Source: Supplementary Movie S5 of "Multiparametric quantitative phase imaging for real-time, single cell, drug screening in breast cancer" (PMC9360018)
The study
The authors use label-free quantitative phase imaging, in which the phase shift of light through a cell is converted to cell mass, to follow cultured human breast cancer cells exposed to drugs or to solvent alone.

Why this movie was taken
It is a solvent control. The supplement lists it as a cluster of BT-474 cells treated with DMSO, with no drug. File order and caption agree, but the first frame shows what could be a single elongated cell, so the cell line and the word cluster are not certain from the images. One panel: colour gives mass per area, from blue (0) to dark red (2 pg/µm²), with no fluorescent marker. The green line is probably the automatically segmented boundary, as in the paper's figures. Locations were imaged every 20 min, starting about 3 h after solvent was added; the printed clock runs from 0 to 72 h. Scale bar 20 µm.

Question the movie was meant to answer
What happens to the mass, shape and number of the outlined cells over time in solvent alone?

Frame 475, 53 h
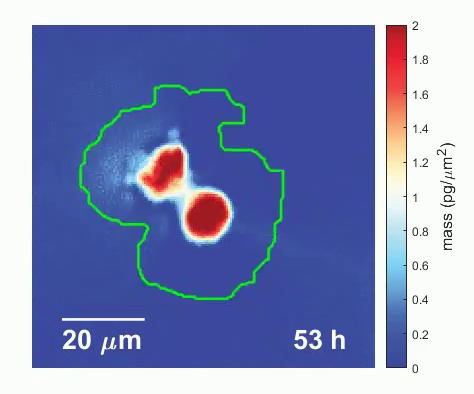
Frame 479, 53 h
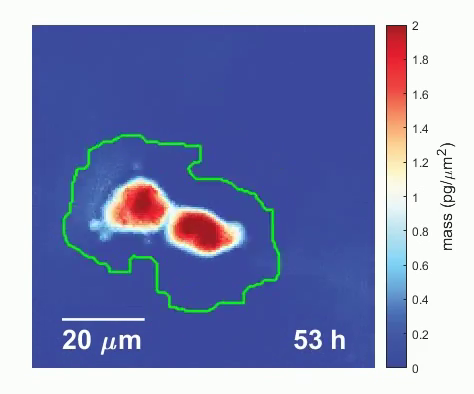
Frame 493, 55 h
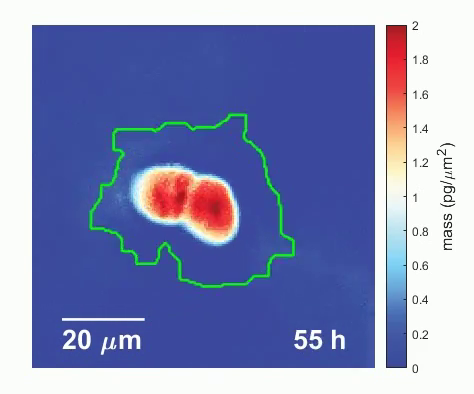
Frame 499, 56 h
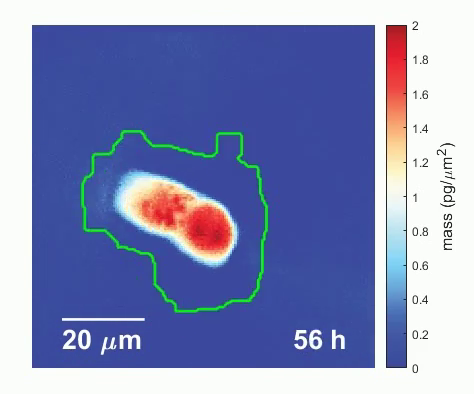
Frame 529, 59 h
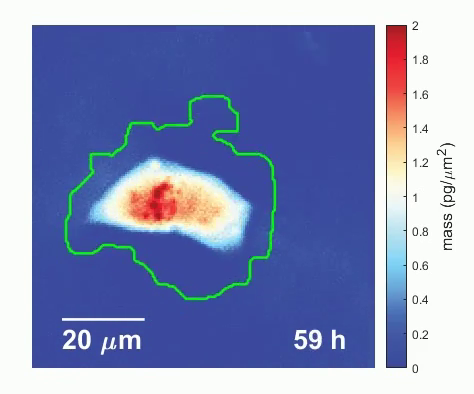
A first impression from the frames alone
Cleavage furrow is lost about ten hours after division. Frames show two well-separated bodies joined by a narrow neck at 53 h, a grooved pair at 55-57 h, shallow notches at 59-61 h, and one smooth outline from 63 h to 72 h. Two or more compact spots persist on either side of a dense core (clearest at 65-70 h), about 14-16 µm apart by the notes, as expected for nucleoli of two nuclei. Failed abscission with late furrow regression is a known route to a binucleate tetraploid cell. Tightly apposed or overlapping sisters would look the same. Such an event in a solvent control would matter because one outline could be scored as one non-dividing cell. That this is one cell is inference.

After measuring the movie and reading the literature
Sister cells hug after dividing, probably not fused
After one breast cancer cell divides in solvent alone, its two daughters press back into one smooth outline; whether they fused was not tested, but the one comparison pair that later divided again (1 of 2 followed) entered division one part at a time, as two separate cells would.

A breast cancer cell in solvent alone rounds up at about 52 h, splits into two bodies joined by a thin neck, and over the next hours becomes one smooth outline. The first reader proposed that the furrow regressed, leaving one cell with two nuclei. I confirm the shape change in this one event. The cause is untested: nothing here marks membranes, midbody or nuclei, and the movie ends before another division.

What is seen. The neck is deepest at 52.7 h (width 0.36 of the smaller lobe). The lobes press together by 53.3 h, show a deeper waist again at 56-57 h, and lose the mass groove at 57.3 h; a shallow notch lasts to about 61 h. The groove is thus lost nearer five than ten hours after division, and not steadily. A dense band then lies at the contact plane and the middle stays about 1.1-1.3 times denser than the flanks. Saturation is low by then and frames are not repeated.

Why two cells are more likely. In S2, same line and treatment, 2 of 2 isolated pairs returned to one outline. One of these 2 divided again. It had looked like a single body for about 57 h; at 64.1 h only one part rounded for mitosis while the rest stayed spread, and at 70.1 h a body at the opposite end did so. Nuclei sharing one cytoplasm should not let part of a cell round up alone. So a smooth outline can hide more than one cell. BT474 is reported to grow in multiple layers, which makes overlap plausible; that the S5 band is overlap is inference.

What counts against this. No interface line is seen in S5, although S6 clusters show such lines. A flat piece beside the dividing S2 cell might be a third cell, sampling was about hourly, and S2 mass is noisy, so that one lineage is not proof. The second S2 pair never divided again and is uninformative. The re-deepened waist and dense centre fit either reading. Binucleation by failed cytokinesis is documented in another HER2+ line and in human hepatocytes; I give it about 15% here.

The source paper. Supplementary Fig. S3e-g appears to show this object, described as 3 cells growing into 6; the passages read do not discuss the division. The movie looks like one cell becoming two. The lesson is modest: outline shape alone cannot count BT-474 cells in these mass maps.

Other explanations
1. Failed abscission with late furrow regression to a binucleate cell (about 15%). For: full furrow then one smooth body; no interface seen; rare failed cytokinesis occurs in another HER2+ line, HCC1954. Against: the one informative S2 look-alike behaved as more than one cell. Not testable here: nuclei, membrane, midbody.
2. The outline always held more than one cell (authors' '3 cells' to '6 cells') (about 5%). For: the legend; a cleft-like vacuolated zone at 39-51 h. Against: the whole object rounds to one sphere and divides into two.
3. Saturation or blur hides the groove (contributes, not sufficient). For: clipping at 2 pg/µm² and a 10x objective. Against: saturation is only 0-8% after 60 h, when the groove is absent.
4. Repeated or spliced frames: not found; updates are steady.

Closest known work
Nearest opened: PMC3679029 (by keyword): HER2+ lines; DIC movies every 5 min show rare failed cytokinesis giving binucleate HCC1954 cells; says BT474 grows in multiple layers. Same: HER2+ breast line and late division outcome. Differs: nuclei and centrosomes were scored, and the movie is not of BT-474. Left as new: at most one label-free example of BT-474 daughters returning to one outline, with no proof of fusion.
PMC11090133 (opened by keyword): human hepatocyte organoids, 5-8% of M phases give a binucleate cell by late furrow regression, shown with membrane and nuclear markers.
PMC4910772 (opened by keyword): MDA-435 cells, 0 binucleate among 232 untreated; fibres disturb cytokinesis.
PMC4844753 and PMC5438690: search entries only, not opened.

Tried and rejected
Mass conservation as a test of fusion: rejected, because display mass jumps from about 550-640 to 800 pg around rounding and is clipped, and two touching cells weigh the same as one binucleate cell. Nucleolus counting: rejected, too many peaks, and both readings predict two nuclei. Finding the S5 object in the S2 field: no match by eye at low resolution; the template-matching script was not completed. Automated S2 division search: 6 strict candidates, at least two of which may lie in one body, so it gives no rate. The body followed from 3.9 h also shows only part of itself rounding at 63.4 h, but it began among several cells, so it was not counted as a sister pair.

